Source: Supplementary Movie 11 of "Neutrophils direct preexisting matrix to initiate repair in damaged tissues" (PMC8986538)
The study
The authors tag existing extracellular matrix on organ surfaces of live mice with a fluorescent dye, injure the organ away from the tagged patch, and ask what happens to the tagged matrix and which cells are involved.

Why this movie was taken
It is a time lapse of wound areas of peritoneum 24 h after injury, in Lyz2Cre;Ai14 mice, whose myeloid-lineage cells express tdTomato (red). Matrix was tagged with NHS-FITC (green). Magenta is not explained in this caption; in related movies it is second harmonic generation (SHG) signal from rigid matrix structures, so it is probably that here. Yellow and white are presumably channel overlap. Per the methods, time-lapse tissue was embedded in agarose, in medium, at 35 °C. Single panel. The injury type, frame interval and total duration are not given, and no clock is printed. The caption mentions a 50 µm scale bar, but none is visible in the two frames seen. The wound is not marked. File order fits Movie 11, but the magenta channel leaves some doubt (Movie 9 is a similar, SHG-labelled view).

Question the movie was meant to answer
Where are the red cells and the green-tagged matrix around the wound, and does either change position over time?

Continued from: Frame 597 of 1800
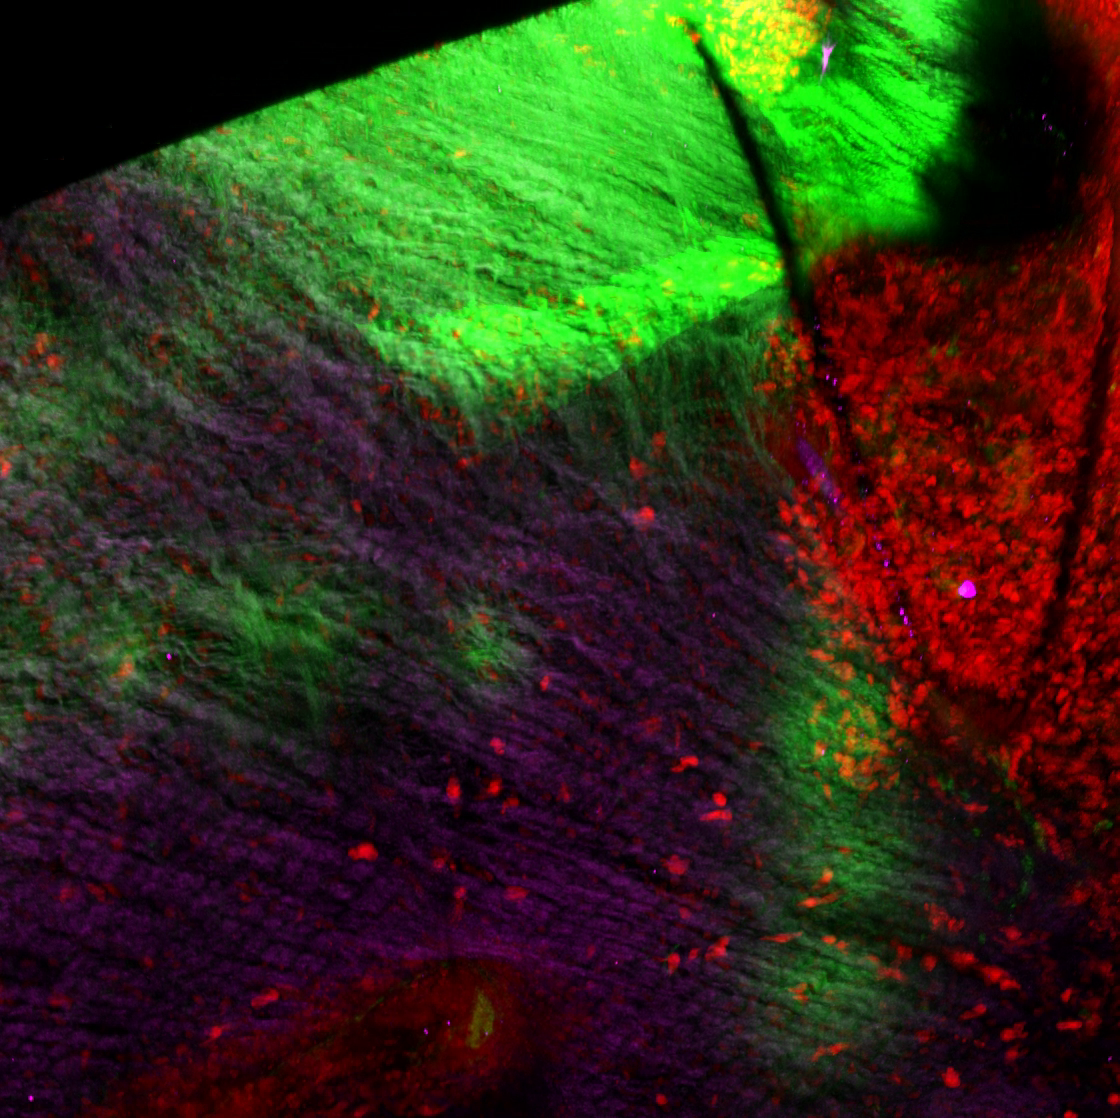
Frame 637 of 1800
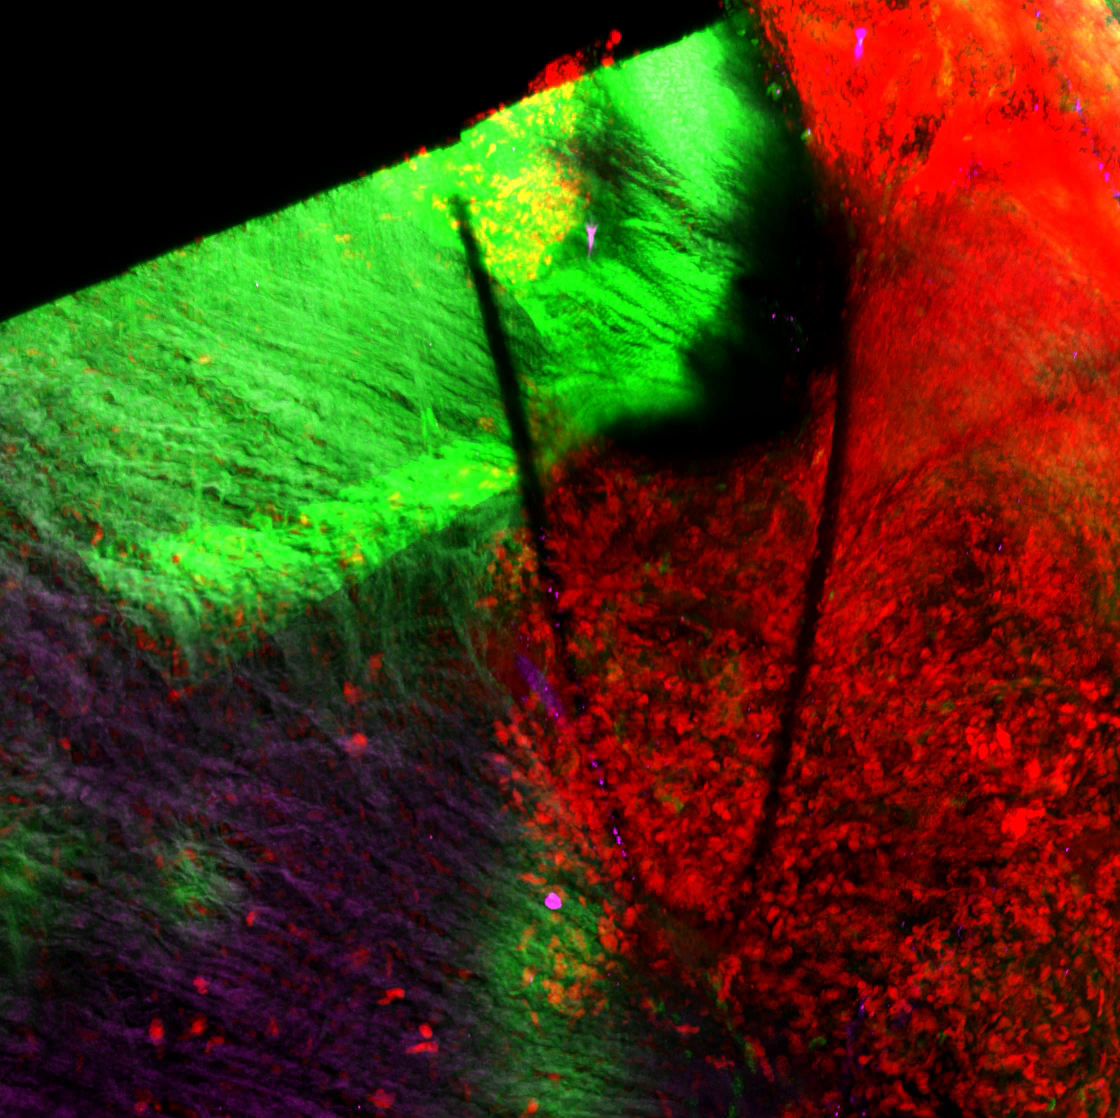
The myeloid cells and tagged matrix still keep their relative arrangement; the view simply travels to more of the infiltrate. One isolated bright particle crosses from the dense mass to the FITC patch, but it slides in the direction of the pan and nearly twice as far as the tissue, so it probably lies well above the surface and is not a migrating cell.

The infiltrate is larger than it looked. tdTomato cells continue past the second dark line and then merge into an intense sheet with fine oblique streaks. This could be aligned, tightly packed cells or exudate, though saturation hides single cells. The dark lines cut across both signals and are probably shadows of overlying fibres. They do not follow the infiltrate's abrupt limit beside the earlier FITC patch, so that limit still needs a tissue explanation such as a wound lip, fold or tear.

The FITC sheet ends in frayed, parallel bundles at a signal-free area, possibly a tear or a fold out of focus. Near the straight outer edge, which could be cut tissue or the limit of the scan, a dense myeloid cluster overlaps tagged matrix, perhaps a focus of matrix handling, but uptake cannot be judged here.

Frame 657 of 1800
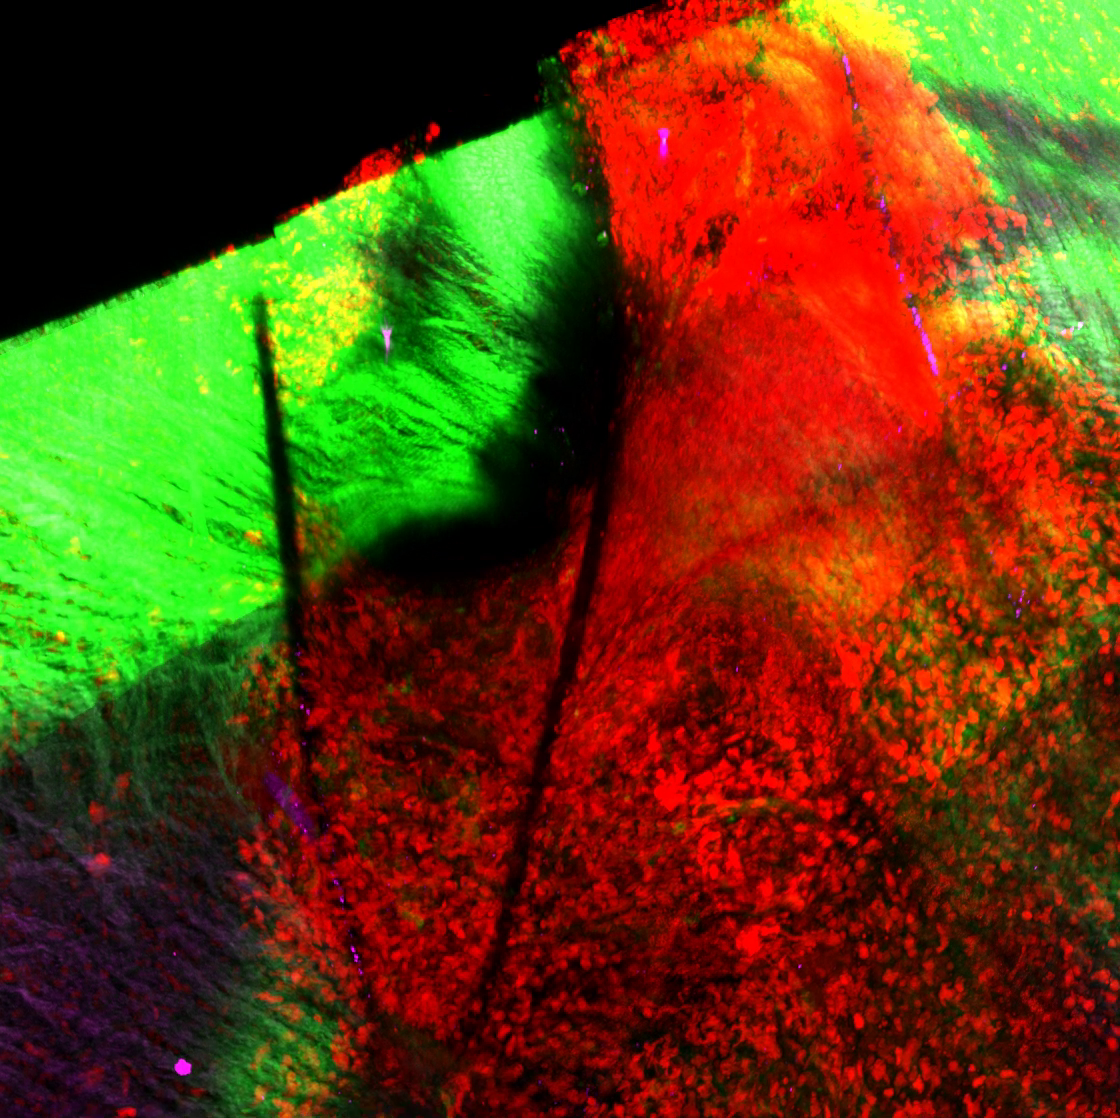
The myeloid cells form a large infiltrate that now proves to be flanked by FITC-tagged matrix on both sides. Across the intense tdTomato sheet, a second fibrous FITC region comes into view, dotted with myeloid cells. This layout would fit an inflammatory plug filling a gap in the old matrix, though the wound is unmarked and cells could simply be lying over continuous matrix.

Along the far flank the boundary is mixed rather than sharp: many cell-sized spots carry both tdTomato and FITC, with diffuse FITC between them. Myeloid cells may be infiltrating, carrying or engulfing tagged fragments there, but cells stacked over matrix would look the same.

Nothing visibly migrates. Tissue near the outer edge shifts less than tissue farther away, in a smooth gradient expected from a tilted three-dimensional view, not from matrix flow. The first sheet's abrupt brightening, stopping at a straight border, is likewise a display change, not new matrix.

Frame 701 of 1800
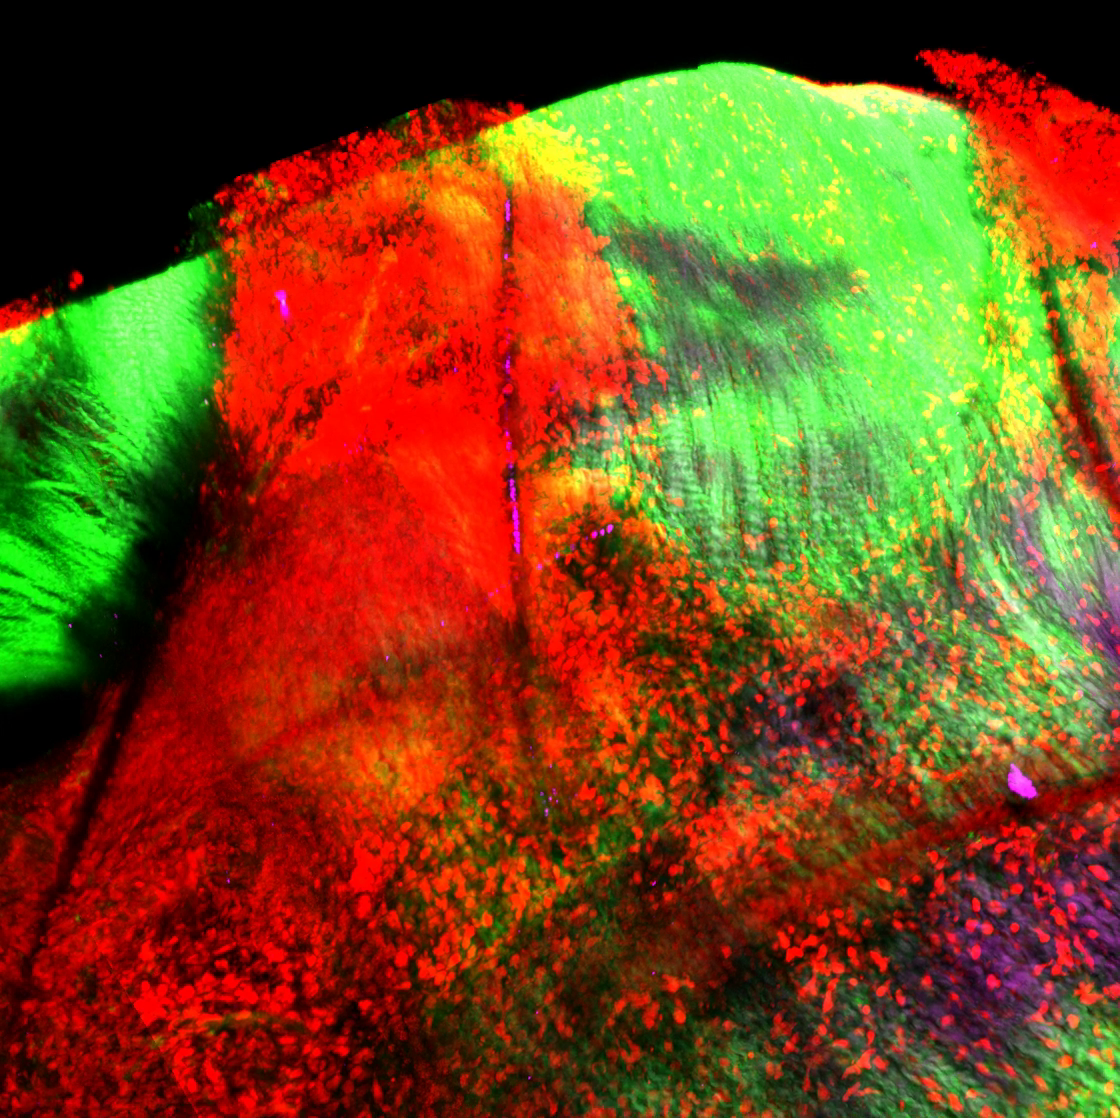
The myeloid infiltrate and tagged matrix keep their relative arrangement as the view moves along the outer edge, so this interval maps more tissue and shows no migration or matrix transport. The second FITC sheet proves broad and fibrous, and beyond it lies another dense tdTomato region. Infiltrate and tagged matrix therefore alternate, weakening my idea of a single plug filling one gap; there may be several inflamed patches, or one wound margin winding through the view.

Away from the edge, the sheet thins into parallel, banded strands. Some mix FITC with probable SHG, as expected if the tag sits on or over fibrillar collagen. Myeloid cells fill this frayed zone, then separate into round and elongated cells over SHG-rich tissue.

tdTomato cells look double-labelled mainly where the local FITC is bright, and look singly labelled over SHG-rich tissue. Much of the earlier apparent overlap is therefore probably cells stacked over tagged matrix rather than uptake, although some engulfment remains possible.

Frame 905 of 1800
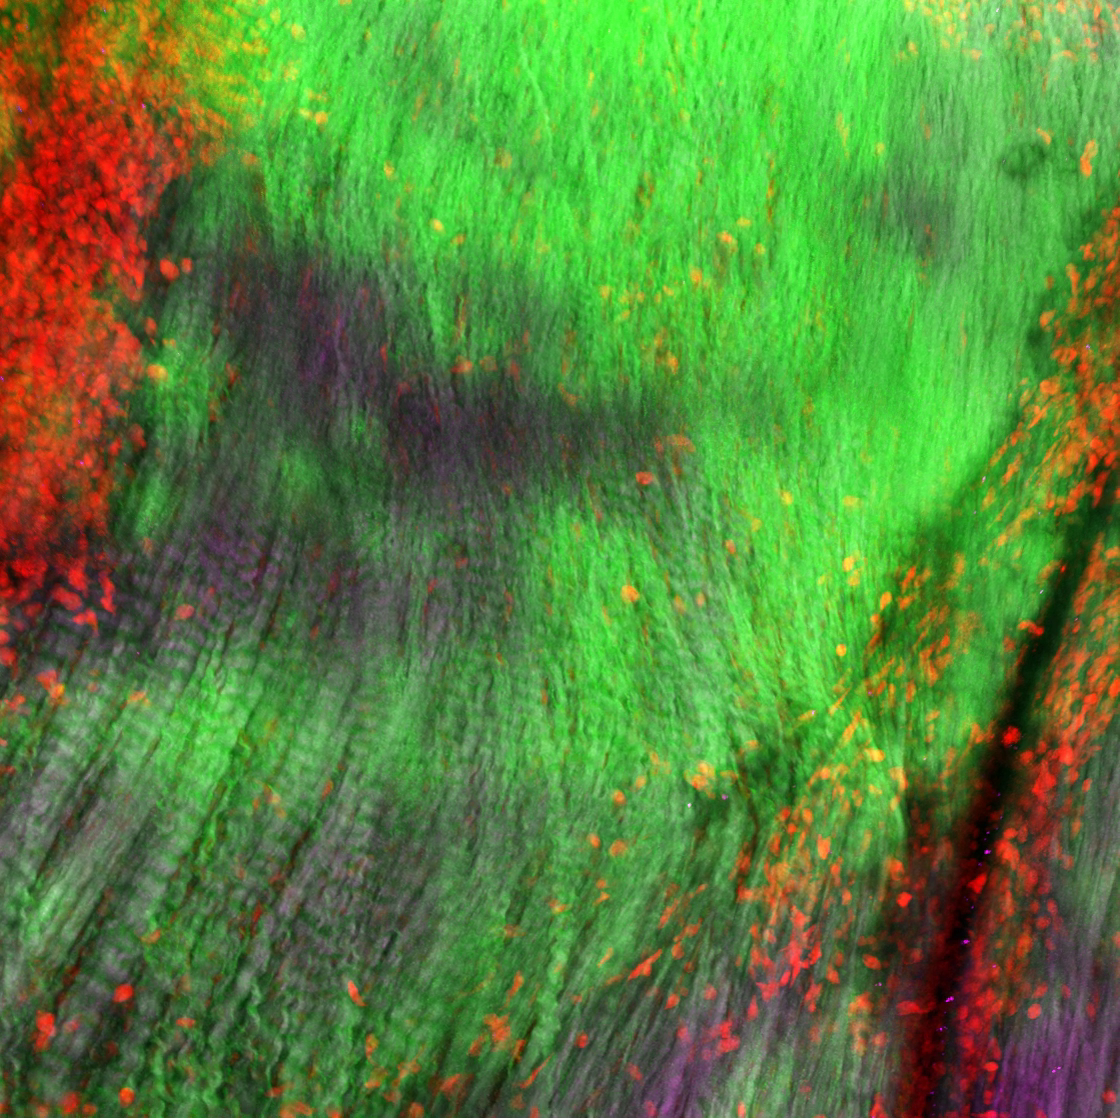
The myeloid cells and tagged matrix again keep their arrangement: the FITC-poor patch, the sheet around it and the infiltrate's border enlarge together as the view closes in, so no migration or matrix transport is visible.

As display saturation falls, the intense tdTomato sheet beside this matrix resolves into tightly packed, mostly rounded cells, correcting my suggestion of aligned cells or exudate, although fluid or fibrin could still lie between them. The cells mass at the matrix edge but are sparse across the sheet. Toward the opposite flank, many are elongated and lie along the fibres, as if the fibres guide or confine them.

Within the FITC-poor patch, probable SHG fibres continue, so this is not a hole in the collagen. Tagged surface matrix may have been lost or displaced there, or the dye may never have bound. The strands' regular cross-bands repeat at about one and a half cell lengths, with the same period in FITC and SHG where they are clearest. Muscle sarcomeres, about 2 µm long, would be several times finer than a cell, so crimped collagen fits better.

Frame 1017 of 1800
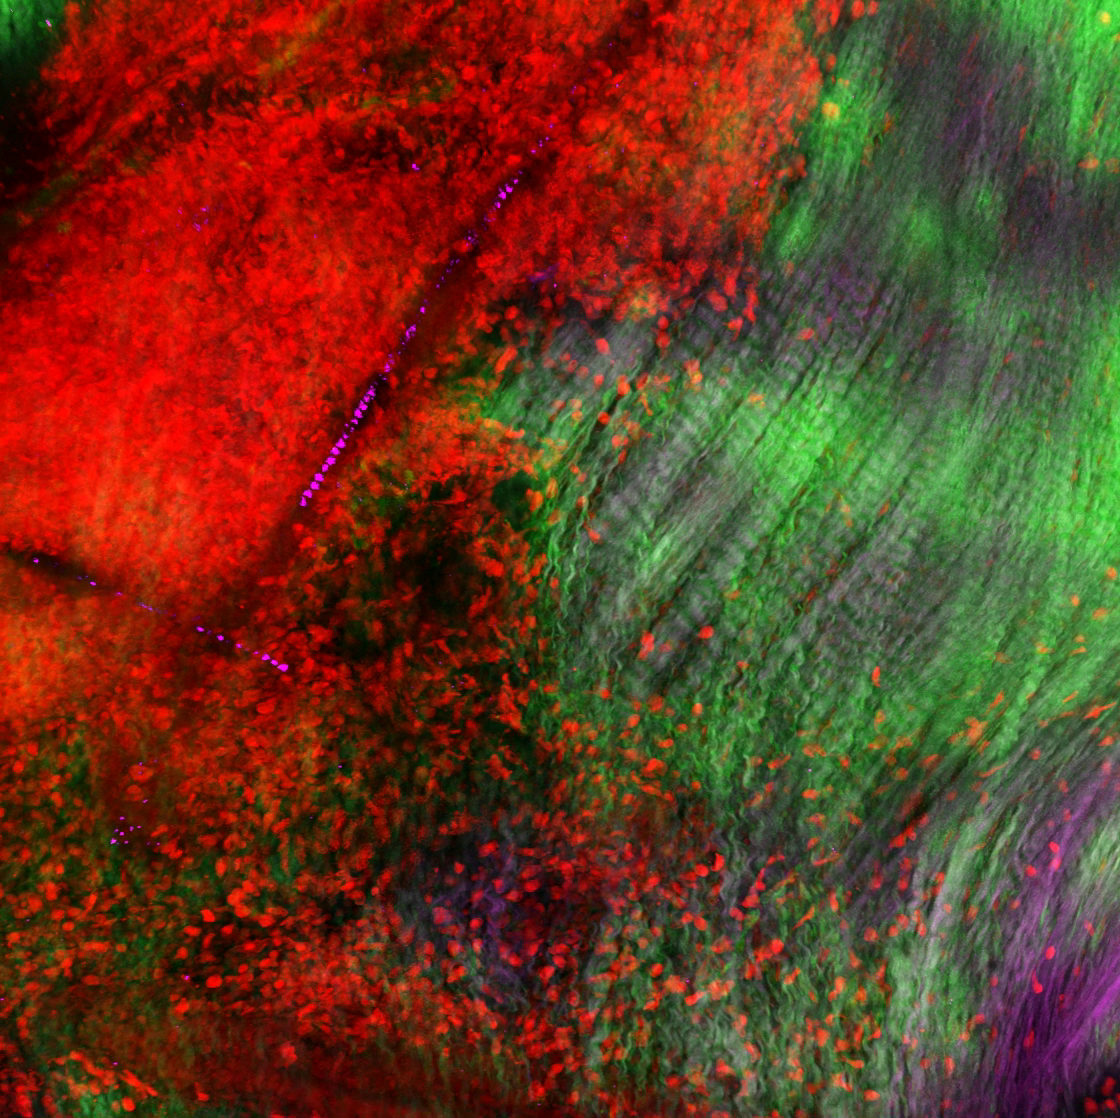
The myeloid cells and tagged matrix still hold their relative positions: the FITC-poor patch, its neighbouring strands and the infiltrate's edge travel together as the view pans back over the infiltrate, so migration and matrix transport remain unseen.

The infiltrate has no single kind of border. Its packed core ends abruptly beside the FITC-poor patch, but elsewhere loosens through irregular, partly elongated cells into separate, mostly rounded cells over FITC- and SHG-rich fibres. This would fit cells spreading from a crowded focus, or converging on it; a still arrangement cannot tell which. Within the loose zone, dark areas carry little FITC or SHG, perhaps where matrix was lost, or where the surface dips out of focus.

Close to this zone the tagged strands become strikingly wavy, while fibres farther away run straighter. That strengthens the crimped-collagen reading and suggests slack rather than stretched matrix here, perhaps from injury or excision. Matrix under strong pull toward the infiltrate should look straighter, although crimp can also be normal.

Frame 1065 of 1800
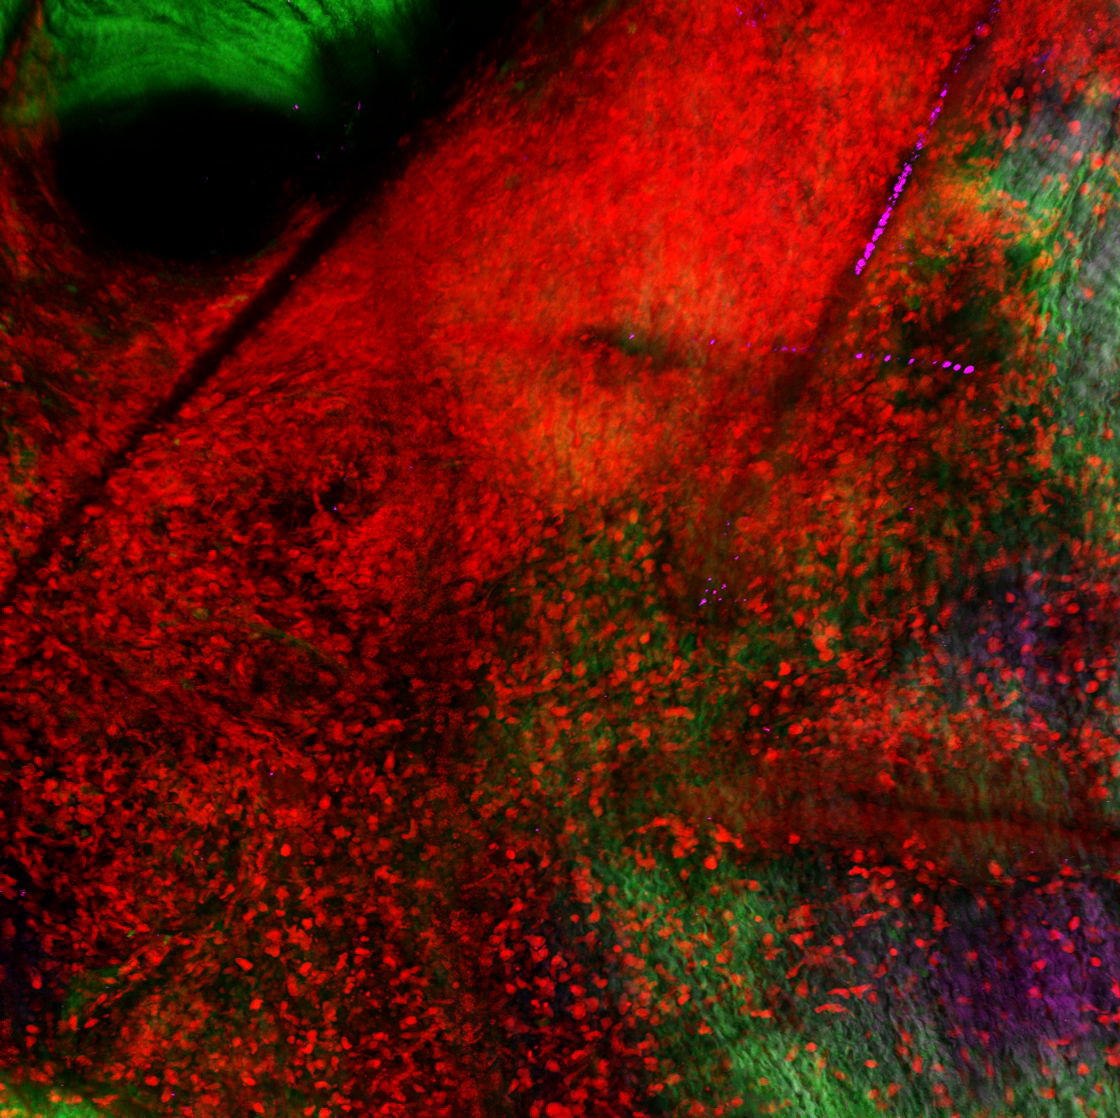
The myeloid cells keep their arrangement as the view pans along the infiltrate, with no resolvable migration or matrix transport. Beyond the bright sheet, the view comes back to the dense mass from its other side. It proves to be a broad field where many separate tdTomato cells sit in dark gaps nearly free of FITC and probable SHG. Cell cover alone therefore explains that loss poorly here. Old matrix may have been destroyed or removed, making this a good wound-bed candidate, although an unlabelled surface, depth or display cutoff could also leave it dark.

Many cells here are elongated, and near the bright sheet they form curved streams around a small cell-poor spot. They may follow fibrin strands, a fold or a vessel, but their alignment does not show movement. Nearby, infiltrate curves around a signal-free oval. This is the dark area where the first large FITC sheet ended in frayed bundles, now seen to be rounded, perhaps a tear or an out-of-focus pit.

One beaded line slides farther than the tissue, supporting an overlying fibre rather than a boundary within the infiltrate.

